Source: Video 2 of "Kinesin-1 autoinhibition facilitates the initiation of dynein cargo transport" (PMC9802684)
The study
The authors work with Aspergillus nidulans, a fungus that grows as tube-like hyphae. They use mutants, including some found by a UV mutagenesis screen, to ask how regulation of the motor kinesin-1 (gene kinA) relates to transport by the opposite motor, dynein.

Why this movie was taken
It shows the microtubule tracks in a living hypha of the kinA K895* mutant, in which a premature stop codon removes the last 33 amino acids of kinesin-1, starting within the IAK motif. A companion movie shows a wild-type hypha. Microtubules are labelled by GFP-TubA (GFP-tagged tubulin), shown in greyscale, brighter where there is more label. There is a single panel; the yellow arrow marks the hyphal tip. Widefield or TIRF-module inverted microscope (Nikon Ti2-E; the illumination mode is not stated), room temperature, 60 frames, 1 s apart, 0.04 s exposure; the printed clock runs from 0 to about 59 s. Scale bar 5 µm.

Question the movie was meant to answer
How are microtubules arranged and oriented in the tip region of this mutant hypha, and how do they change over about a minute?

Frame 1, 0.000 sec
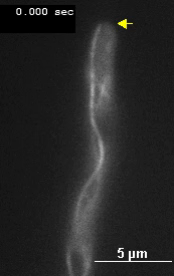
This is the apical end of an *Aspergillus nidulans* hypha, where microtubules serve as the rails for long-distance transport. From other work, most microtubules near the tip point their dynamic plus ends toward the apex, with minus ends anchored at spindle pole bodies on nuclei and at septa. Kinesin-1 walks tipward and helps deliver dynein to those plus ends; dynein then carries cargo such as early endosomes back. The kinesin-1 IAK motif normally folds the tail onto the motor heads and restrains them. K895* truncates this region, so the motor is probably less inhibited. The movie asks whether the tracks themselves remain normal, since altered tracks could by themselves disturb transport.

The mutant has assembled at least one long, continuous microtubule or thin bundle, which GFP-TubA shows running along the hypha, bending midway, and hugging one side almost to the apex. Unpolymerized tubulin probably makes the cytoplasmic haze. A blurred patch about 4 µm behind the tip may be another microtubule out of focus. Farther back, tubulin lines a dark oval, probably a nucleus, which excludes tubulin in interphase, though a vacuole would look similar. A single frame cannot give polarity; growth and shrinkage of the ends will be the evidence.

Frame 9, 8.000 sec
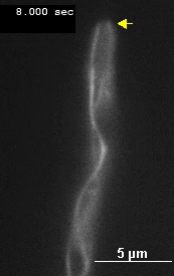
The tracks near the apex are being remodelled within seconds while the long microtubule, or bundle, persists. On the flank this track follows, its bright stretch ends about 3 µm behind the tip. From about 4 s that end advances tipward by nearly half a micrometre, and a thinner line continues to the apex. This fits a second microtubule polymerizing alongside the first, with a tipward plus end, at about 0.1 µm/s. In this fungus, EB1 at growing ends averages about 7 µm/min, or 0.12 µm/s, in one strain (PMC3967960).

On the opposite flank a second end also grows tipward. GFP-TubA there stops about 1.5 µm short of the apex at 1 s and reaches it by 8 s, advancing fairly steadily at about 0.2 µm/s, so this is more likely an arriving microtubule than one simply moving into focus. Two tipward-growing ends favour plus ends toward the tip without proving it. The blurred patch resolves at 1 s into an X, supporting two crossing microtubules, then softens as they shift, shorten or leave focus.

The midway bend tightens into a kink with a small outward nub. Motor forces or growth against the cell wall could buckle it; the nub might be a short crossing microtubule.

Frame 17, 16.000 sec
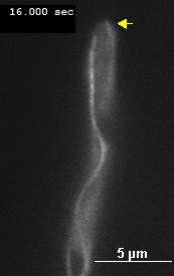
Individual microtubules near the apex are growing and shrinking at their tipward ends, which strengthens the case for plus ends facing the tip. On the flank with the main track, the brighter, probably two-microtubule stretch pauses until about 11 s, then extends roughly 1.2 µm by 15 s. That is near 0.3 µm/s, faster than the earlier run and plausible for polymerization here, though sliding could also lengthen the overlap. Its thinner partner still runs close to the apex at 15 s, but at 16 s it stops about 1 µm short, probably a catastrophe followed by rapid depolymerization.

One arm of the former X, a diagonal microtubule meeting the main track, shortens from its tipward end between 9 and 13 s and is gone by 15 s. This favours depolymerization over a simple shift, although it could also have left focus.

The opposite flank keeps its line to the apex and the midway bend persists, so this mutant retains continuous rails while their ends turn over.

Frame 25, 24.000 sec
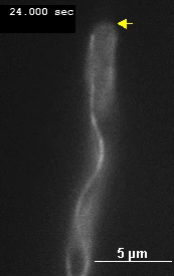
Two microtubule ends on the main-track flank appear to pass each other, one shrinking and one growing. This fits the bright stretch being two overlapping polymers: its line signal is about 1.7 times that of the single line nearer the apex, and it falls to the single-line level once one polymer has gone. The shrinking end continues the retreat seen at 16 s. It moves rearward at 0.3–0.4 µm/s until about 21 s, then speeds up to about 1 µm/s, and by 24 s lies some 6 µm behind the apex. Sliding is less likely because the remaining track shows no matching rearward shift, and bleaching would not produce a retreating boundary.

The growing end meets it about 1.5 µm behind the apex at 18 s, when this flank of the dome is briefly empty, and then continues tipward at about 0.1 µm/s. A rescue of one polymer exactly as its neighbour fails would look similar, but each end keeps nearly the same speed through the meeting point, which favours passing.

On the opposite flank, the microtubule reaches the apex until 23 s but ends nearly 1 µm short at 24 s, probably a catastrophe at the tip. Wild-type *A. nidulans* microtubules likewise grow to the tip and then retract (PMC3967960).

The midway nub disappears by 23 s and the bend relaxes, perhaps because a crossing microtubule was lost or compression eased.

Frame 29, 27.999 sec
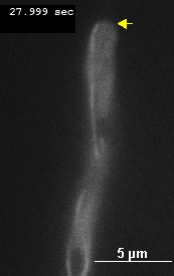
The long rail comes apart: the catastrophe already under way carries its shrinking polymer back past the midway bend. The tipward end retreats about 4 µm between 24 and 26 s, roughly 2 µm/s, then slows to under half a micrometre in the last second. This fits plus-end depolymerization from the apex side, with the surviving stub toward the nucleus. By 28 s no microtubule is visible across a gap of about 2.5 µm, although some could run out of focus.

The opposite flank loses its microtubule in parallel. Its end retreats from the apex at about 0.8 µm/s, losing some 3 µm by 27 s, and the rest of the line is no longer distinct at 28 s. A retreating boundary points to depolymerization rather than a focus change.

The loss of the rail exposes a separate thin microtubule along the apical flank, with its rear end visible near the bend, so the "rail" was at least two overlapping microtubules. A short piece beside that end may be a remnant. The front end gains about 0.6 µm and curves into the apex by 28 s, continuing the slow tipward growth begun earlier. The rear end seems to shift half a micrometre tipward from 27 to 28 s, through shortening, sliding or tilting out of focus. Cargo may briefly lack a direct track here.

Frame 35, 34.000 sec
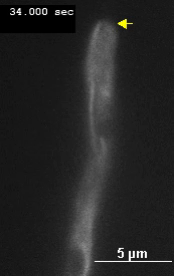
The catastrophe now runs to the nucleus, removing the rear stub of the long microtubule. Its tipward end barely moves until 29 s, loses about 0.6 µm by 30 s and nearly 1 µm more by 31 s, and no sharp line is left ahead of the nucleus at 32 s. These steps match the 1–2 µm/s of the earlier retreat, so depolymerization alone could explain them. The tubulin line on that side of the nucleus lasts to 32 s, then vanishes by 33 s while the opposite line persists. The nuclear "lining" was therefore at least partly microtubules passing alongside. The vanished line may be the rear of the same polymer, though no sharp line joined the two and its loss in one second could include defocus.

About 6 µm ahead of the nucleus now has no sharp track, though the haze could hide one. The apical-flank microtubule remains; its rear end fades at 29 s and sharpens again by 34 s near its former place, as expected if it dips out of focus. Beside it, the short piece curls into a hook at 29–31 s, then straightens, suggesting a stable polymer flexed by motors or crowding rather than a shrinking remnant. A patch reappears near the former X from 30 s, and a faint streak beyond it on the opposite flank may be a new or refocused microtubule.

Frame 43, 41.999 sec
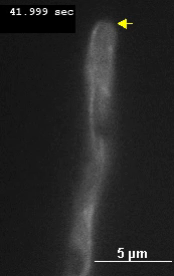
A microtubule comes into view in the stretch the earlier catastrophe emptied. Apparently continuous with the line that persisted beside the nucleus, it reaches about 2.5–3 µm ahead of the nucleus by 37–38 s. It brightens along most of this length at once instead of lengthening from one end, so it was probably already there and moved into focus. From 38 to 42 s its bright end barely advances; the polymer has paused or bends out of focus there. About 3 µm between it and the short piece at the bend still shows no sharp track.

The opposite flank appears to be refilled by growth. A faint end advances tipward from just ahead of the former X, covering about 2 µm between 31 and 42 s, near 0.2 µm/s, and by 42 s it shows as a small tubulin spot. The trace is weak before 41 s, but its rate matches the other growing ends here.

The apical-flank microtubule persists with little change, suggesting it is comparatively stable. The patch at the former X takes on an oblique, streak-like shape from about 39 s, consistent with a microtubule coming into focus.

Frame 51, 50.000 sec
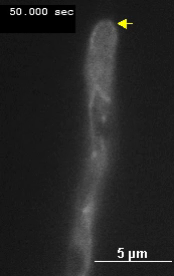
A microtubule end continues to grow toward the apex along the opposite flank, supporting tipward plus ends. The tubulin spot seen at 42 s advances about 0.9 µm by 45 s, near 0.3 µm/s and within the range of earlier growth, then lingers just short of the apical dome until about 47 s. Its bright end then becomes indistinct, but by 50 s a faint line on this side curves into the apex, so the polymer may have arrived there rather than been lost.

The streak at the former X sharpens by 50 s into an oblique microtubule over 1 µm long that meets the flank track, whose nearby segment now leans inward. These could be two crossing polymers or one bent sharply, so polarity is unclear here. Tubulin puncta also appear behind it by 49 s and near the midway bend by 50 s. They may be short polymers or microtubules seen end-on, though a focus shift could have revealed all of these together.

The bright end ahead of the nucleus has hardly advanced, so the emptied stretch lacks a continuous visible track. A paused end or a microtubule turning out of focus remains likely.

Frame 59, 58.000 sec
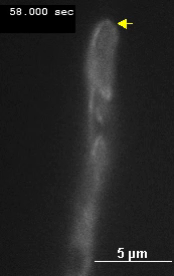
The oblique microtubule at the former X is now shown to cross the flank track. At 51 s it reaches about 1.8 µm and extends past that track, and by 57–58 s the two have separated and the flank track has straightened along the wall. This favours two crossing polymers over one sharply bent microtubule. Its end near the opposite flank stays nearly in place while its visible length rises and falls from second to second, ending as a compact, two-lobed patch. That pattern suits a polymer tilting or flexing through the focal plane better than steady depolymerization.

Near the midway bend, the punctum lengthens into a streak and joins a neighbouring line in an arch by 57 s. Two microtubules may be converging, or one may be buckled. From about 53 s a faint line runs back from the arch for some 1.5 µm toward the nucleus, so part of the emptied stretch again shows a track, newly grown or refocused.

The bright end ahead of the nucleus holds until 55 s but is gone by 57 s. No retreating boundary is seen, so defocus is as likely as catastrophe.

On the main-track flank, a microtubule is now clearer where it curves into the apical dome. The mutant therefore still places tracks at the tip, and its earlier end dynamics mostly suggest tipward plus ends. Normality needs the wild-type comparison.

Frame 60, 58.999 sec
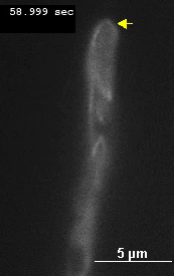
The oblique microtubule at the former X probably flexed or tilted rather than depolymerized. Its compact, two-lobed patch opens within one second into a faint streak roughly 1 µm long, with the brighter end still beside the opposite flank. Regrowth over most of that length would far exceed the 0.1–0.3 µm/s seen earlier. The punctum behind it also looks more like a short oblique streak, so it may be a tilted polymer too.

Near the midway bend, the arch persists and one limb sharpens, though one buckled microtubule and two converging ones remain indistinguishable. A faint line still trails back from it, but no sharp track is visible just ahead of the nucleus. The flank microtubule still curves into the apical dome.

Over the minute, this kinesin-1 mutant keeps mostly lengthwise tracks reaching the tip region, and the clearest growth and shrinkage suggest tipward plus ends. Whether their number or dynamics are normal needs the wild-type movie.

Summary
Microtubules in this kinesin-1 mutant form mostly lengthwise tracks whose tipward ends switch between growth and shrinkage, so the rails are continually remodelled. At 0 s, GFP-TubA marks an apparently continuous rail from beside the probable nucleus, around the midway bend and almost to the apex. Its brighter stretch carries about twice the signal of a single line, so two polymers overlap there. One end grows tipward from about 4 s at roughly 0.1–0.3 µm/s and reaches the apex by 27–28 s. The other polymer, which had reached the apex, probably undergoes catastrophe at about 15 s. The two ends appear to pass at 18 s. The shrinking end speeds up from 0.3–0.4 to 1–2 µm/s, passes the bend by 26 s and leaves nothing sharp ahead of the nucleus at 32 s, though defocus may contribute at the end. A separate apical-flank microtubule remains.

The opposite flank shows a similar cycle: growth to the apex by 8 s, retreat from 23 s at about 0.8 µm/s, and new growth from about 31 to 45 s at 0.2–0.3 µm/s. One microtubule becomes visible ahead of the nucleus at 37 s and is lost from view by 57 s. Oblique and arched polymers become prominent late, while the flank microtubule still reaches toward the dome at 59 s.

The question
The movie answers this partly. Arrangement is clearest: tracks are few and mainly lengthwise, often along the flanks, with oblique polymers behind the tip (0, 16, 50 and 59 s). Tipward growth on both flanks (1–8, 4–27 and 31–45 s) and fast retreat from the apex on both (15–31 and 23–27 s) suggest tipward plus ends, as reported for the region between the tip and the first nucleus in this fungus (PMC6065395). Polarity remains inferred, because no end marker is present and several other polymers show no clear growth direction. Over the minute, the continuous-looking rail gives way to separated tracks (0 versus 34 s), while the apical region keeps at least one. The companion wild-type hypha also has a few mainly lengthwise tracks, on average between one and two visible across the hypha in both movies, and one clear end there grows tipward at about 0.2 µm/s. Nothing obvious therefore sets the mutant's tracks apart, but one hypha of each, with microtubules leaving focus, cannot establish normality.

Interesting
1. The apical-flank microtubule has a rear end near the bend, away from the nucleus (26–37 s). It may be severed, released or nucleated in the cytoplasm. Confidence is low to moderate, since this end fades and returns as if dipping out of focus. Fast volumetric imaging with a γ-tubulin or minus-end marker would test this.

2. Loss of the rail leaves up to 6 µm without a sharp track (33–34 s), soon after the opposite flank has also lost its microtubule (23–28 s). Such gaps might stall early endosomes or kinesin-1. The visible gap is fairly certain; a true absence and its effect on transport are not. Two-colour volumetric imaging of microtubules and cargo, in mutant and wild type, would test it.

3. A short polymer hooks and straightens (29–34 s), and an arch forms near the bend (57–59 s). Less-inhibited kinesin-1 might push or slide microtubules, but crowding, polymerization or other motors could too. The shape changes are reasonably clear; the cause is speculative. Bleached marks on microtubules, compared among wild type, kinA deletion and K895*, would separate sliding from end growth.

